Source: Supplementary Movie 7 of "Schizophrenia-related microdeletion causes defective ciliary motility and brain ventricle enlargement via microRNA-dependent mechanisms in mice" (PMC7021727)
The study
The authors use mice modelling 22q11-deletion syndrome, including mice lacking one copy of the microRNA-processing gene Dgcr8, to study ventricle size and the motile cilia of the ependymal cells lining the ventricle walls.

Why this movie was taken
It is the in vivo example from a control animal, an anaesthetised 8-month-old Dgcr8+/+;Arl13b-eGFP mouse. The eGFP labels only primary and motile cilia, shown in greyscale. Overlying cortex was removed to expose the left lateral ventricle, and cilia lining it were imaged by two-photon laser scanning (940 nm, 25x water-immersion objective). Single panel, 150 frames, scale bar 10 µm. The methods give sampling of 90-120 Hz and say images were stabilised for breathing movement. The printed clock runs from 00:00 to 02:29 s, advancing about one count per frame; this does not fit that rate if read as minutes and seconds, so real timing is uncertain.

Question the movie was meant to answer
Can individual cilia on the lateral ventricle wall be followed in a living mouse, and how, if at all, do they move?

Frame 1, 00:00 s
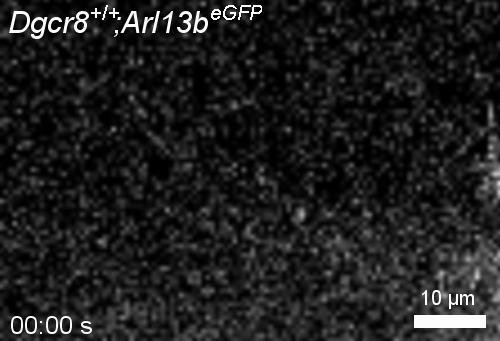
Ependymal cells line the lateral ventricle as a single layer facing the cerebrospinal fluid, and each mature cell normally carries a tuft of motile cilia. Inside each cilium, dynein motors slide microtubule doublets against one another, and the axoneme converts that sliding into bending. In other ependymal preparations, mean beat rates run from about 11 per second in mouse slices (PMC2791093) to about 36 per second in warm rat slices (PMC3555703), moving fluid close to the wall. Arl13b is a small GTPase of the ciliary membrane, so its eGFP fusion outlines the cilium while the cell body stays dark. This animal has both Dgcr8 copies and provides the control: can single cilia be followed in a living brain, and do they beat? Sampling at 90–120 Hz should catch several positions per beat.

At this instant the labelled cilia are sparse and barely above photon noise. The clearest is a thin upright process, roughly 10 µm long and so of plausible motile-cilium length, which meets a brighter patch at the field's edge, probably a tuft base or overlapping cilia. A fainter oblique line out in the lumen cannot be told from noise. Hazy signal nearby probably comes from cilia out of focus or blurred by movement. One frame cannot separate beating cilia from still ones, nor exclude primary cilia.

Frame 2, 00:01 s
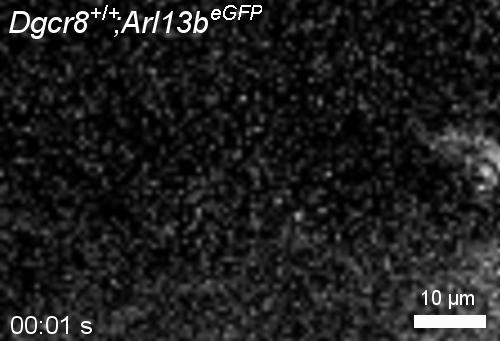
The tuft at the field's edge appears to have swung its cilia over between two consecutive samples, as expected if the axonemes are bending actively. The upright process is gone, and Arl13b-eGFP now forms a broad arched band leaning sideways from the same bright patch, about 10 µm long like the earlier process. The patch itself has barely moved, so the shafts seem to pivot about an anchored base; sliding of the whole tissue would have carried both. The band is wider than one cilium, so it probably contains several cilia moving together, or one that moved during the scan.

If the sampling rate in the methods applies, the interval is about 10 ms, a fraction of a typical ependymal beat. The fainter oblique line has also disappeared, perhaps because that cilium moved or left focus, or was noise. A small focal shift could likewise have revealed different cilia in the tuft. Two positions suggest motility, but rhythmic beating requires the cilia to return.

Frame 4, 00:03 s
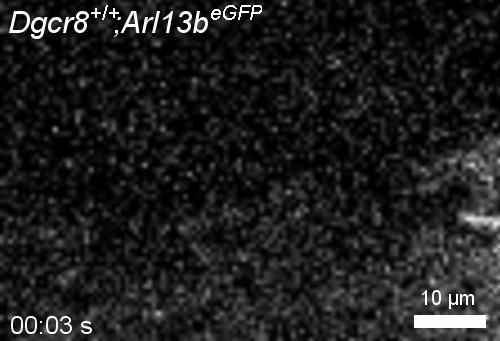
The cilia at the field's edge keep changing shape from one sample to the next, which fits active bending of their axonemes. Between the two clock times, the arched band sharpened into bright oblique strands, with a thin shaft turning sideways from them. Together they spanned more than 10 µm with a marked bend, as expected if dynein-driven sliding bends one part of the axoneme more than another. Now those strands are gone: a faint, splayed arch remains, and a sharp process about 5 µm long lies several micrometres away from it, toward the hazy signal.

That haze has stayed roughly in place, which argues against movement of the whole tissue. The short process may be the same cilium swept across, or a neighbour entering the thin focal plane; its base is out of view. The bright patch I took for an anchored base was probably overlapping shafts, because it too has changed position and form. No cilium has clearly returned to its starting posture, so rhythmic beating remains unproven.

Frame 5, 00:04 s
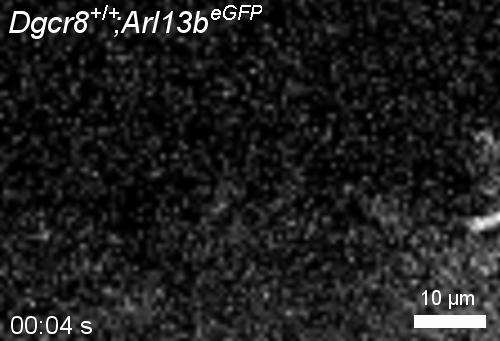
One labelled process, either a single cilium or a few bundled together, can now be followed between consecutive samples, and it is changing angle and shape. The short process beside the haze lay almost flat; it is now tilted and slightly curved, with the part nearer the field's edge raised toward the faded arch. Its visible end has moved only about 1 µm, so this is a much smaller change than the earlier sweeps. Motile cilia typically slow as they reverse between strokes, so this may be a turning point in the beat, but one interval cannot show that.

More Arl13b-eGFP now lies sharply in focus along the shaft, probably because more of it lies in the focal plane or neighbouring cilia overlap. Meanwhile the splayed arch has shrunk to a faint patch, as if those cilia swept out of view or focus. The shaft still runs out of the field, so its base probably lies beyond the edge and the visible end is the free tip. If so, the bend is starting near the base while the tip lags. Rhythmic beating is still unproven.

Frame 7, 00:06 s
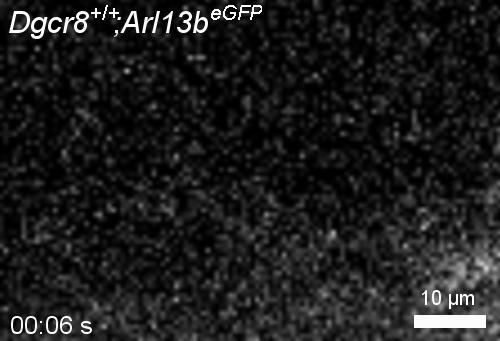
The followed cilium, or small bundle, left view within two samples, a much larger movement than the small change before it. Its visible part first drew back about 4 µm toward the field's edge and rose about 2 µm toward the site of the old arch, leaving only a bright spot; then that disappeared too. This is what a cilium based beyond the edge would do if it curled up off the wall, the bright spot being its free end or a bent part of the shaft. A slide of the whole tissue is less likely, because the neighbouring haze stayed where it was.

As the shaft vanished, Arl13b-eGFP brightened in that haze without forming a sharp line. A different group of cilia may have come closer to focus, or the cilia may have swung down there, blurred. A slight focal shift could also explain both changes. At the 10–40 beats per second reported for ependyma, a cycle would span about 2–12 samples, so a return is still awaited.

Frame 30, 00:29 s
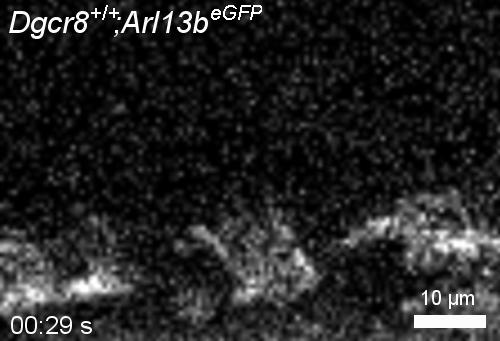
The ependymal cilia are now shown to beat rhythmically, the return I was waiting for. Several tufts, probably each from one multiciliated cell, line the wall with Arl13b-eGFP sharply in focus. This richer view most likely means the wall has shifted into the focal plane, not that more cilia became active.

The tuft at the field's edge pivots about a nearly fixed base: it arches toward the middle tuft, is laid flat the opposite way one sample later, stays low, then rises, leans back and arches again. The straighter, upright sweep resembles an effective stroke, but without a flow tracer I cannot assign stroke direction. The cycle takes about six samples, or 15–20 Hz at the stated sampling rate, within the reported ependymal range.

Neighbouring tufts hold different postures at the same moment, which argues against breathing as the cause. The thin bright process I followed earlier has also returned: it leaned in and lay flat again seven samples later, and similar leaning shafts showed near the field's edge at 00:16 and 00:22 s. It is sharper and brighter than the edge tuft's shafts and seems to lie just beyond that tuft, so it is probably a separate cilium or tight bundle with a similar rhythm.

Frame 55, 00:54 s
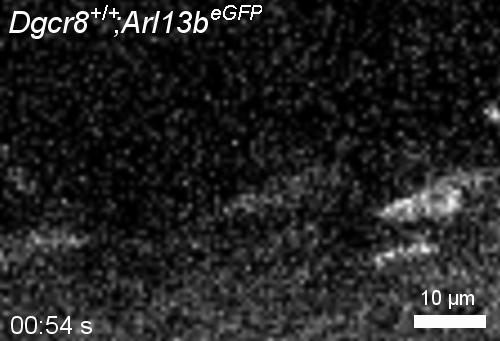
The ependymal cilia are still beating, so the control's rhythm persists after many intervening cycles. The edge tuft swings from leaning away from the middle tuft, through a more upright posture, over toward it, then lies low before gathering into a bundle again. Similar postures recur after about six samples, giving 15–20 Hz at the stated sampling rate, with no clear change in beat.

The ventricle wall has shifted about 6 µm toward the dark, fluid-filled lumen, carrying tufts on both sides with it. The weaker middle and far tufts have therefore probably left best focus rather than lost cilia or Arl13b.

A thin Arl13b-positive line, about 8 µm long, now lies on the tissue side of the edge tuft, some 6 µm below it. It holds nearly the same place and angle while the tuft sweeps, further evidence that the beat is not tissue motion. It could be a primary cilium, an immotile cilium, or a row of anchored ciliary bases; its length and stillness alone cannot decide.

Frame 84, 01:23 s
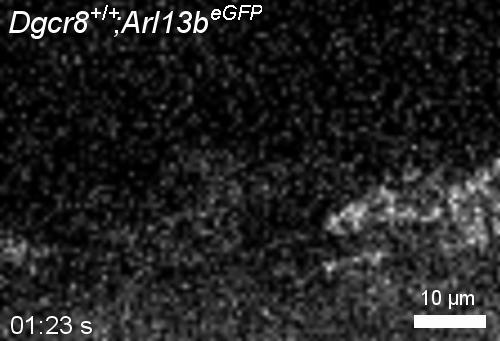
One bright, thin, Arl13b-positive process has now been followed through about four complete beats, from 00:55 to 01:21 s, the clearest view yet of a single ciliary cycle. It is 12–15 µm long and probably one cilium, though a tight bundle is possible. From upright it swings down toward the middle tuft in about two samples, its outer part trailing, and lies almost flat along the wall. The part near the base then stands up first, making an arch and then a hook. The bend moves outward along the shaft over three to four samples, until the process is upright again. This fits dynein-driven bending travelling from base to tip: a broad sweep toward the middle tuft, like an effective stroke, and an unrolling recovery, although no flow is visible to confirm that. The cycle takes 6 to 6.5 samples, about 14–20 Hz at the stated sampling rate, with no clear slowing.

A second bright shaft springs from nearly the same place and often leans the other way, so two neighbouring cilia, or two from one cell, are probably out of step.

The wall has slid about 8 µm along its length, bringing the process into view. The former edge tuft and the thin line beneath it moved together, so this is tissue drift. The line stays put as cilia sweep nearby, but its identity remains open. The process fades after 01:21 s, probably out of focus, while the tufts keep beating.

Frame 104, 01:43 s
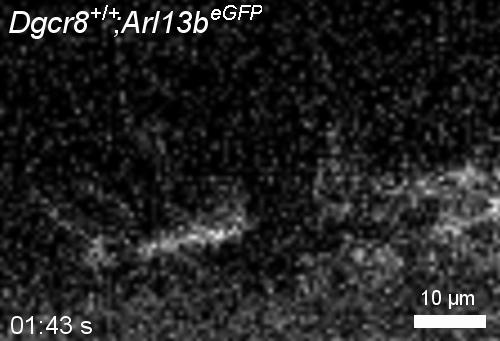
The ependymal cilia are still beating. The middle tuft, weak since 00:54 s, shows sharp Arl13b-positive shafts again, which supports the earlier reading that it had left focus rather than lost cilia or label.

Its cilia splay upright, gather and curl into a rounded hook toward the next tuft along. Within one sample they lie in a flat strand about 14 µm long, probably several overlapping cilia, while a thinner process leans the opposite way. The flat strand with its opposed process also appeared six samples earlier, and a similar strand five samples before that, so the cycle is about 16–22 Hz at the stated sampling rate, with no clear slowing. The tight hook shows strong bending along the shaft, as expected from regulated dynein sliding and not from a stiff rod pivoting. The opposed shafts may belong to one tuft out of step or to neighbouring cells, since their bases are not resolved.

Because the wall has slid along, the original edge tuft now lies well inside the field, faint and diffuse, and a neighbouring tuft has come in at the field's edge. The anchored thin line beneath the original edge tuft is also only a diffuse patch, probably through a focal shift, so its identity stays open.

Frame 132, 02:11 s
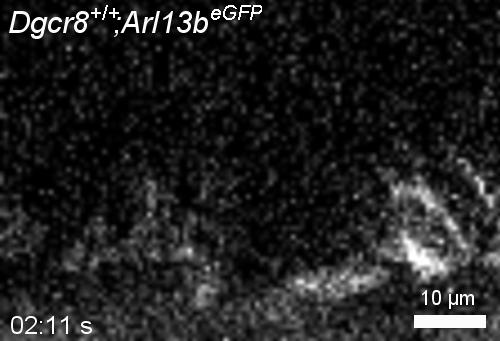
The ependymal cilia keep beating at about six samples per cycle, with no clear slowing. The tuft now sharp at the field's edge is the neighbour that slid into view, one cell or more beyond the original edge tuft. That original tuft has faded from the focal plane above the site of the anchored line.

The new tuft's base shows how the beat is built. From a splayed, upright posture, the tuft flattens toward the middle tuft within one sample. The near-base shafts then swing away while the outer parts still curve back, forming an arch and then a hook. Once the shafts are low on the far side, their near-base part rises first, with the outer parts trailing. This is the same order, in the same direction, as the thin process followed around 01:23 s, so cilia along this stretch probably share a beat axis. A base that leads in both directions supports bends travelling from base to tip, probably as dynein activity switches along the axoneme, although overlapping cilia may blur this.

An anchored band beside the tuft stays put as cilia sweep past. It lies where the thin line was carried, so it is probably the same structure seen at another depth. Its present size, roughly 13 by 3 µm, makes one primary cilium less likely than a row of ciliary bases or several immotile cilia.

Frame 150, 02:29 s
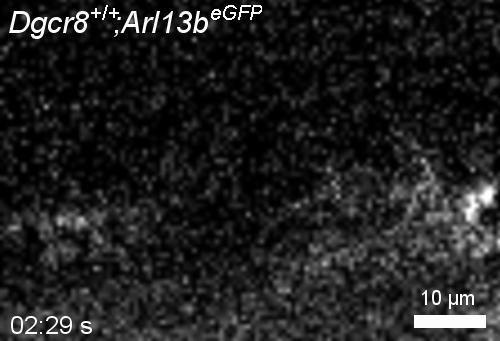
The ependymal cilia are still beating in the last samples of the recording, though fading signal leaves the final cycle incompletely visible. The edge tuft arches and lies flat toward the middle tuft within one sample, swings back with its outer parts curling behind, then lies low on the far side before its shafts rise again. This repeats the earlier base-first order and again fits bends travelling outward along the axoneme. A thin neighbouring process, about 10 µm long, stands almost upright while the tuft is flat, so nearby cilia are not all in step.

Arl13b-eGFP weakens in the tuft and the anchored band together, more likely because the wall is leaving focus than because beating stops. The band's identity stays unresolved.

In this control, tufts can be followed over repeated beats, and one thin process, probably a single cilium, could be followed over about four. The rate is roughly 14–22 Hz if the stated sampling holds. Fluid transport itself was not seen.

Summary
Ependymal cells line the lateral ventricle and carry tufts of motile cilia, whose dynein-driven bending is known to move nearby cerebrospinal fluid. Arl13b-eGFP outlines these cilia. From 00:00 to 00:06, only fragments of moving cilia crossed the focal plane, so rhythm could not be judged. By 00:29, several tufts were in view, and the edge tuft swept over, lay flat, rose and returned in about six samples. Beating continued throughout, with no clear slowing. From 00:55 to 01:21 one bright process was followed through about four cycles, each a sweep toward the middle tuft and an unrolling return, with the bend moving from base to tip. Meanwhile the wall slid some 14 µm along its length, so the sharp edge tuft at 02:11 is a neighbour of the first one; it beat in the same order and direction. The kymograph stripes recur every five to six samples early and late, but come from these two different tufts, and the gap between them reflects the shift of the wall. By 02:29 the signal was weakening, probably through focus. At 90–120 Hz sampling, the beat is about 14–22 Hz and the whole recording lasts under two seconds.

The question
Largely yes. The movie clearly shows ependymal cilia moving in a living mouse: they beat rhythmically, bending along their shafts about anchored bases. One thin process, probably a single cilium though a tight bundle is possible, was followed for about 27 consecutive samples (00:55–01:21). Elsewhere overlapping shafts and a shifting wall mostly allow only tufts to be tracked, best around 00:29, 01:43 and 02:11. The frequency depends on the stated sampling rate, because the printed clock read literally would give an implausibly slow beat. The mouse was anaesthetised, and in rat slices one volatile anaesthetic slowed ependymal cilia (PMC3555704), so the awake rate may differ. One control recording cannot show what Dgcr8 loss does.

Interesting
Neighbouring tufts hold different postures at the same moment (00:29). Between about 00:18 and 00:48 the first edge tuft and the far tuft both cycled in about 5.9 samples, but the middle tuft between them in about 5.5, so its phase slipped. This suggests the tufts are not rigidly locked by fluid coupling. It rests on only five cycles. Phase maps over many cells, with added beads to report flow, would test it.

An Arl13b-positive line or band stays anchored below the beating cilia (00:54, 01:23, 02:11). In rat, short primary cilia on this wall average about 2.5 µm and motile cilia about 9 µm (PMC4623158), so an 8–13 µm structure is unlikely to be a typical primary cilium. A row of ciliary bases or immotile cilia fits better. Imaging in depth, then staining the region for basal bodies, would decide.

Around 01:03–01:15 two bright, isolated shafts seem to spring from nearly the same place and lean apart. They could be two members of a sparse tuft, or a cell with only two cilia, a rare type known in the lateral ventricle (PMC5477523). This is a guess, because the bases are not resolved; staining basal bodies in the same cell would test it.

